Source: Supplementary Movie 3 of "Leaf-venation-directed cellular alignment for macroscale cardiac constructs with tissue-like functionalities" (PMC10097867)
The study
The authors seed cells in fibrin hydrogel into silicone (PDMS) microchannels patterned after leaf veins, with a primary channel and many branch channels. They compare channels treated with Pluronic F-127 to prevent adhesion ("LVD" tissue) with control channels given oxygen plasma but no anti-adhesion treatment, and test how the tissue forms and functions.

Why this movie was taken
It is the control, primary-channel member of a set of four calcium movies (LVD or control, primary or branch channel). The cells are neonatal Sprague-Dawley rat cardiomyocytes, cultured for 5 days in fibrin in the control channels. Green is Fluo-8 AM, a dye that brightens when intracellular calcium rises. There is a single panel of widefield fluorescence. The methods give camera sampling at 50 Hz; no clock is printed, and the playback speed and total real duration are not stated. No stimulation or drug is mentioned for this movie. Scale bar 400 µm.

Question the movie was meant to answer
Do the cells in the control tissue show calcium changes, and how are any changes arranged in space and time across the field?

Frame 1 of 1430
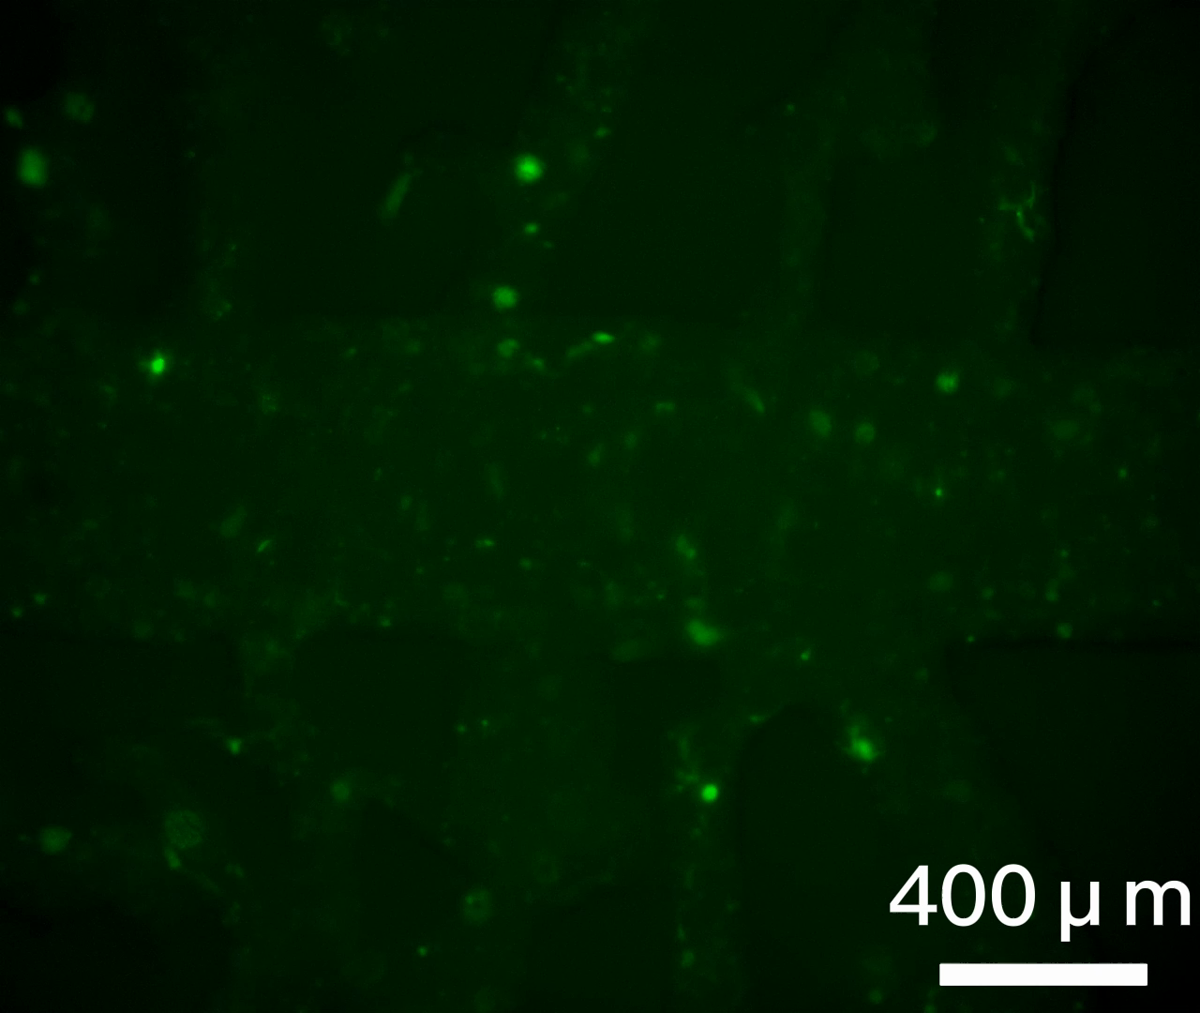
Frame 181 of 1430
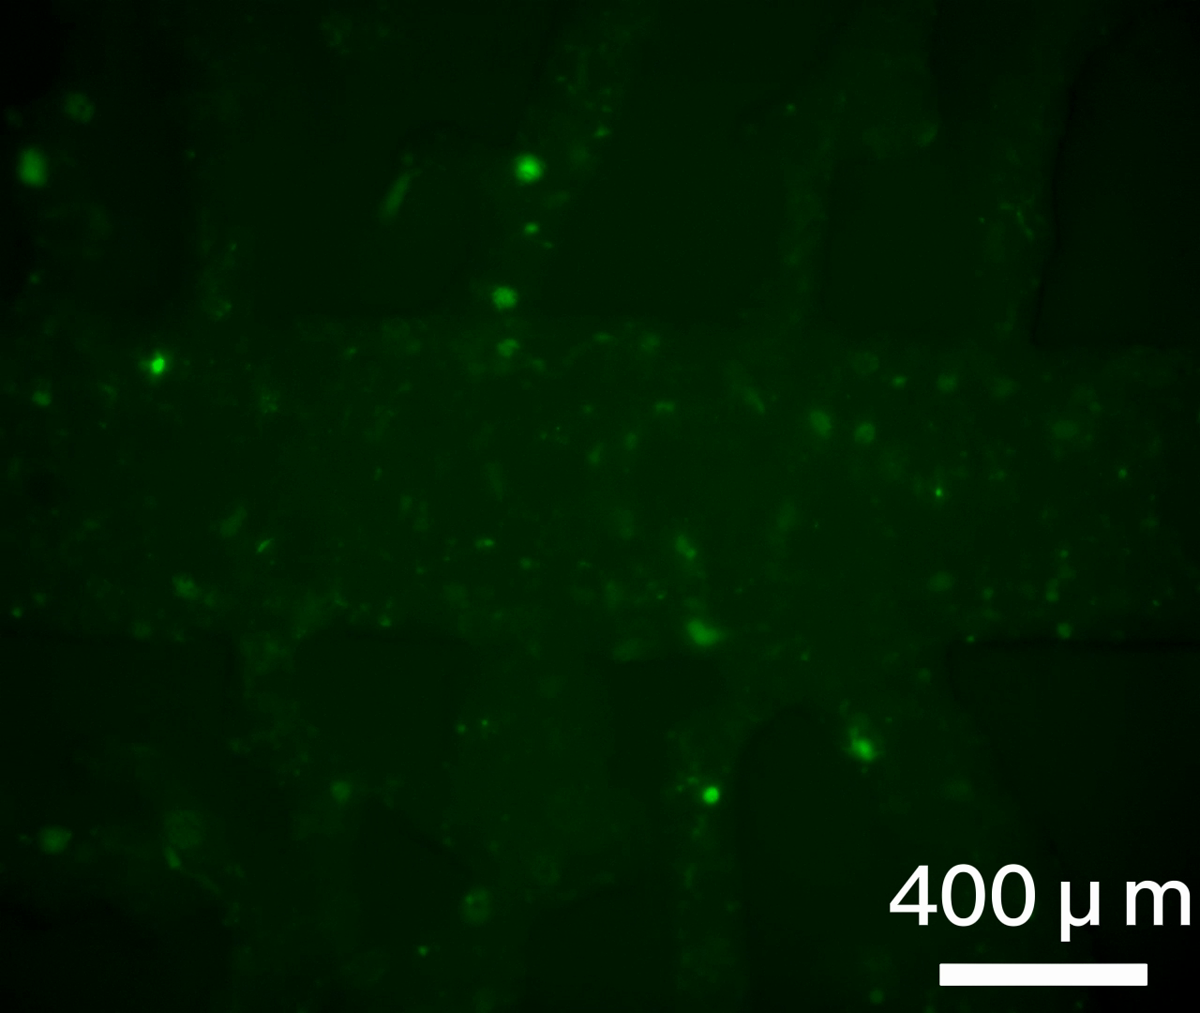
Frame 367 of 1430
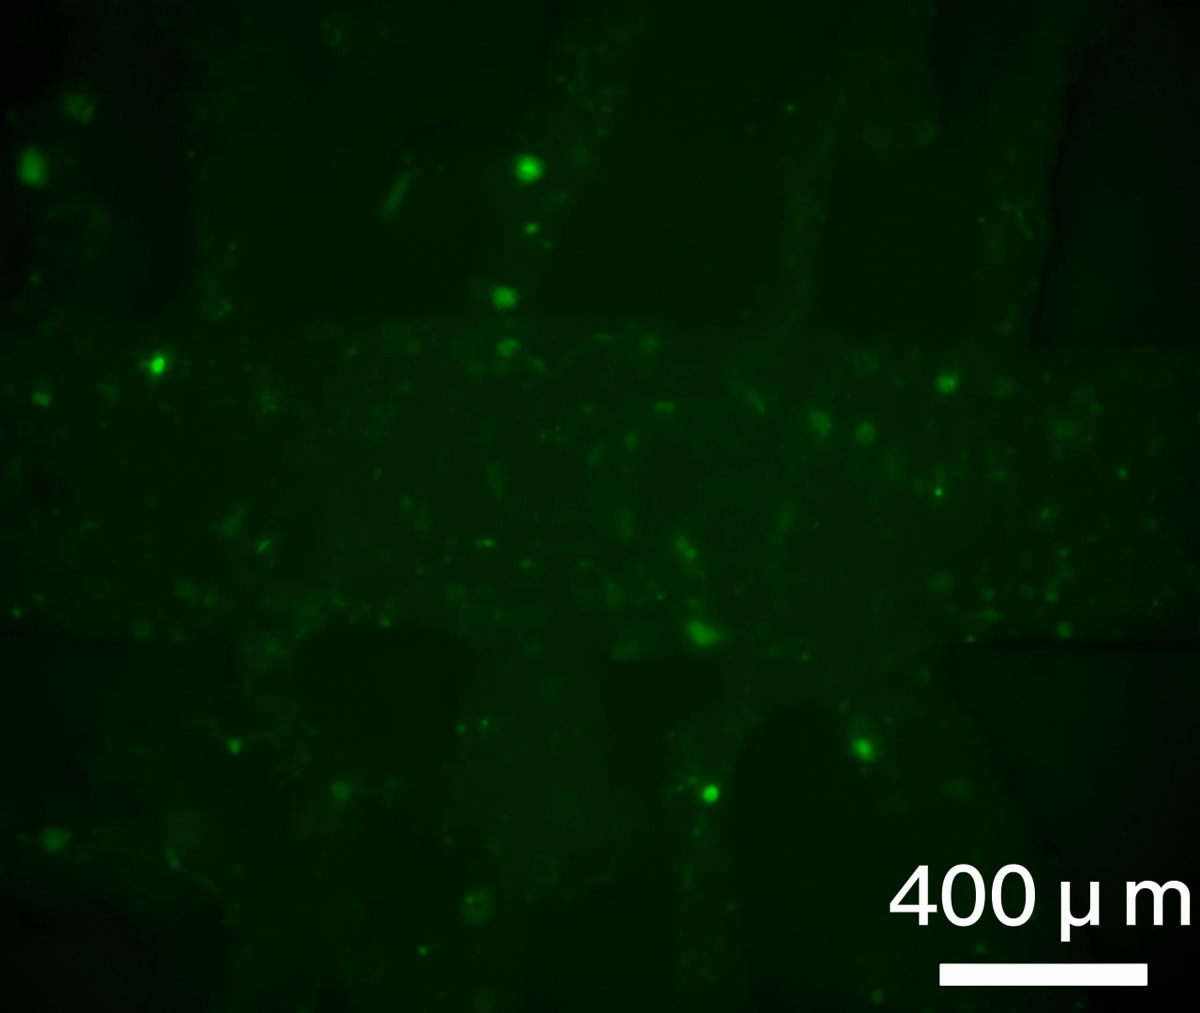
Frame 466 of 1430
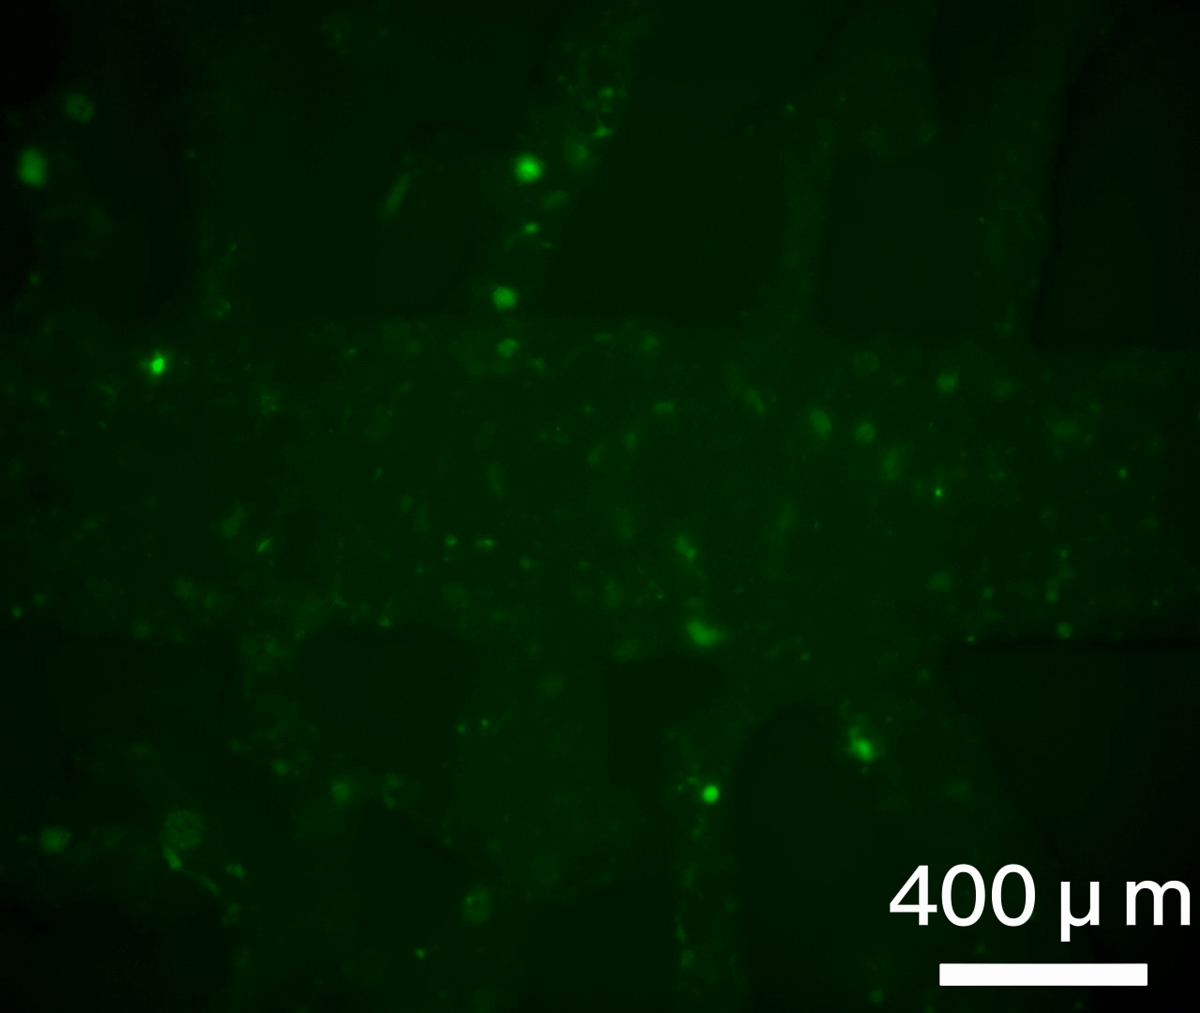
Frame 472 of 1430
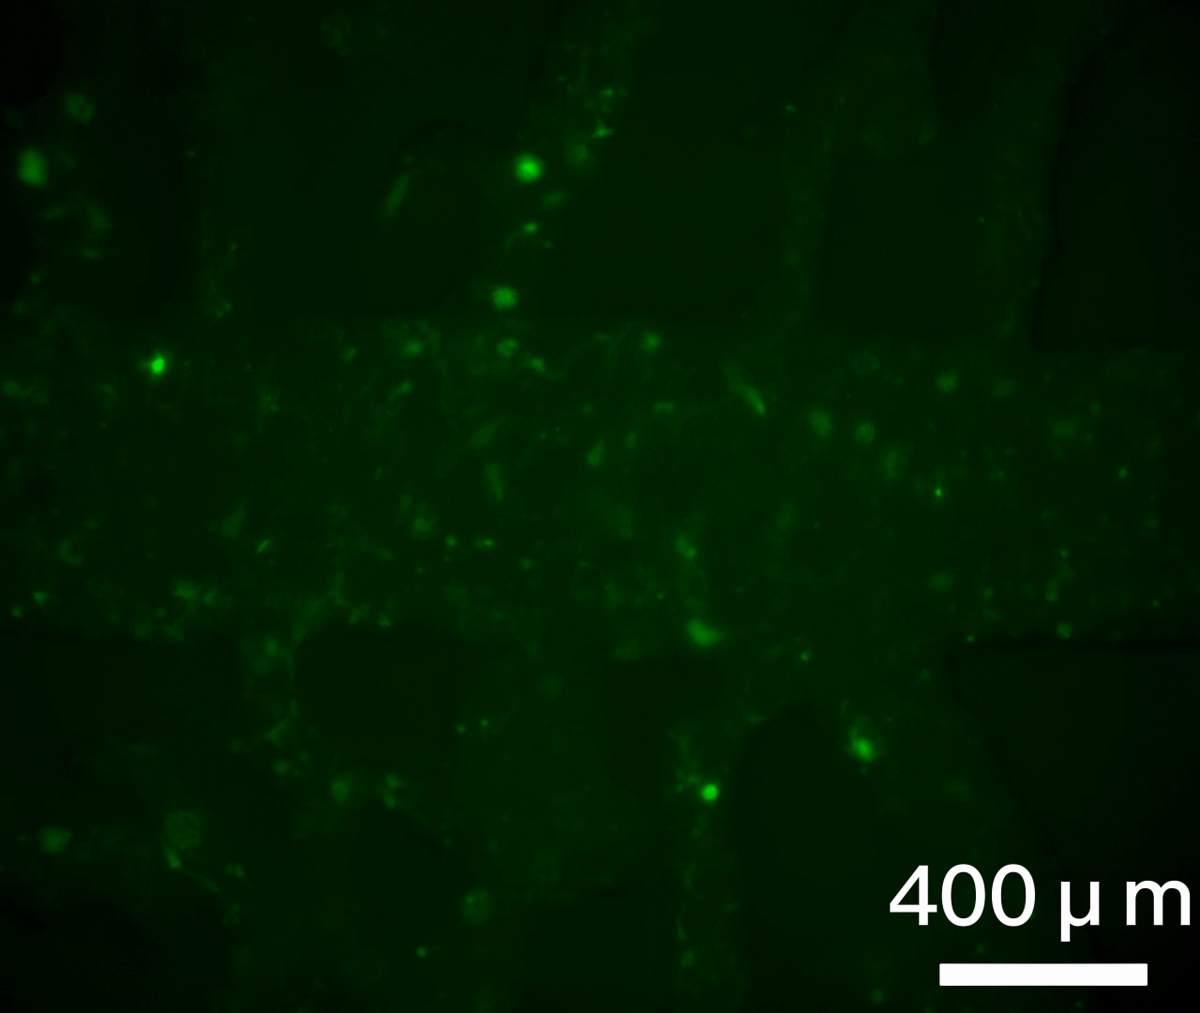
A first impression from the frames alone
A repeatedly firing cell falls silent for about half the movie, then resumes. The branched cell is bright at frame 1 and fires near 136, 322, 481 and 688–694. It is then dark in all later sheet panels once it has recovered (by about 727) until it fires again near 1366. Its earlier intervals are about 160–210 frames, but the silence lasts about 670. It ignores the third and fourth wide events during that gap. It returns clearly bright, so bleaching, dye loss or death do not explain the pause. Inference: the cell may switch between firing and quiescent states, be suppressed by unseen input, or have its stores or membrane potential shifted by slow drift.

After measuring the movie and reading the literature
A small heart-cell group pauses, then resumes firing
In one control movie, a small patch of rat heart cells stops its roughly once-a-second calcium pulses for about four seconds and then fires again; the paper's own figure already plots this trace, similar pauses are known in such cultures, and why it paused cannot be told.

What cannot be tested comes first: voltage, calcium stores and response to stimulation were not recorded, and there is one pause in one cluster. Its cause is therefore untested.

The pause itself is real. The branched cell crosses half-height at frames 136, 320, 480, 692 and 1366, with near-equal heights before and after. Between 760 and 1330 its trace stays at 28.9 +/- 0.25 grey levels, against peaks near 48. A matched filter finds nothing there above 0.43 grey levels; injected transients of 0.8, about 4% of a full event, are recovered 96.5% of the time, but 0.4 only 26%. Firing above about 4% is excluded, smaller events are not. Background is flat, the cell stays faintly visible and other cells keep firing.

The unit is not one cell. All 8 ROIs at the spot, four of them off the branched cell, share every onset and the pause, and the neighbour at (1013,156) has a narrower transient, so it is not scattered light. A small rise precedes the restart. It exceeds all quiet windows in the whole-cell trace, but in only 2 of 8 ROIs, and before only 1 of 5 events. It suggests local initiation, no more.

Relation to the tissue is mixed. Of five onsets, two match the neighbouring strip within 3 frames, one follows it by 20, one (320) has no strip event and one (1366) leads it by about 13. During the pause it follows 0 of 2 waves. Coincidence exceeds circular shift (p about 0.01), but post hoc and from five events. I favour irregular automaticity in a weakly coupled cluster (about 0.65) over intermittent block of driving input (about 0.28); they are hard to separate here. Lower CX43 area in control tissue agrees with weak coupling, although GJA1 expression did not differ.

In time this is modest: about 4 s after beats about 1 s apart, from the Fig. 4d scale bar. At the set threshold 0 of 3 other calcium movies show such a pause, and two other sites in this movie do; a looser threshold adds one ROI each in Movies 4 and 1.

The paper already plots it. ROI 4 of Fig. 4b lies at this cluster, and all five peaks of the yellow trace in Fig. 4d fall at the movie's relative times, around the same flat stretch. The text says only 'disorderly and asynchronous'. The nearest paper, PMC4452796, counts pauses over 3 s in rat cardiomyocytes on PDMS. What is left as new is small.

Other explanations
1. Intermittent entrance block: earlier beats partly driven by the strip or by an off-screen source, link lost after 692, restart an escape beat. For: onsets with the strip at 135 and 480, lag of 20 frames at 692, 0 of 2 waves followed in the pause. Against: fired at 320 with no strip event; one pause only; the foot is weak. Probability about 0.28; not cleanly separable from the best explanation.
2. Drift of stores or membrane state (first reader). A baseline rise under 0.4 grey levels occurs during the pause, heights are unchanged. Not testable here; it could be the mechanism under the best explanation.
3. Single-cell firing/quiescent switch. Against: all 8 ROIs, including neighbours, pause together. About 0.05; a single pacemaker cell leading the rest is not excluded.
4. Artefact (bleaching, focus, freeze, missed transients). Against: checks, and the injection test. Under 0.02.

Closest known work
Nearest: PMC4452796 (opened, selected passages): neonatal rat cardiomyocytes on PDMS or glass; counts pauses over 3 s in 30 s videos (sample ratio 0.1 glass, 0.24 PDMS 1:20, 0.05 PDMS 1:40), describes 'occasional pauses between bursts of faster beats', and links instability to lower Cx43 and more activation sites. Same: cell type, PDMS, pause length. Differs: monolayer contraction video, not a small cluster in fibrin.
PMC9541716 (opened by keyword): murine cultures, long pauses, one of 6.07 s in a 15 min recording.
PMC8178324 (opened by keyword): isolated mouse cardiomyocytes with mean intervals of 0.12-5.3 s; small clusters can fluctuate as much as single cells.
PMC5877903 (opened by keyword): model of mixed pacemaker and quiescent cells; context.
PMC5684290 (abstract only): stability of rhythm grows with cell number.
Left as new: only the description that neighbours pause together and ignore two sheet waves in this recording.

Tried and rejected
Hidden transients during the pause: none above about 4% of a full event; below that the test is blind. My earlier figure of about 1% was the size of the measured change, not the detection limit.
Foot as a cluster-wide sign of local initiation: narrowed to 2 of 8 ROIs and 1 of 5 events.
Frame freeze, bleaching, focus: rejected.
Single-cell switch: rejected, since neighbours share it.
Full independence from the strip: not supported.
General property of control tissue: not supported; the control branch movie has no pause at the set threshold and 1 of 86 ROIs at a looser one. The gaps in Movies 4 and 1 from a derivative detector did not hold up under half-height detection.

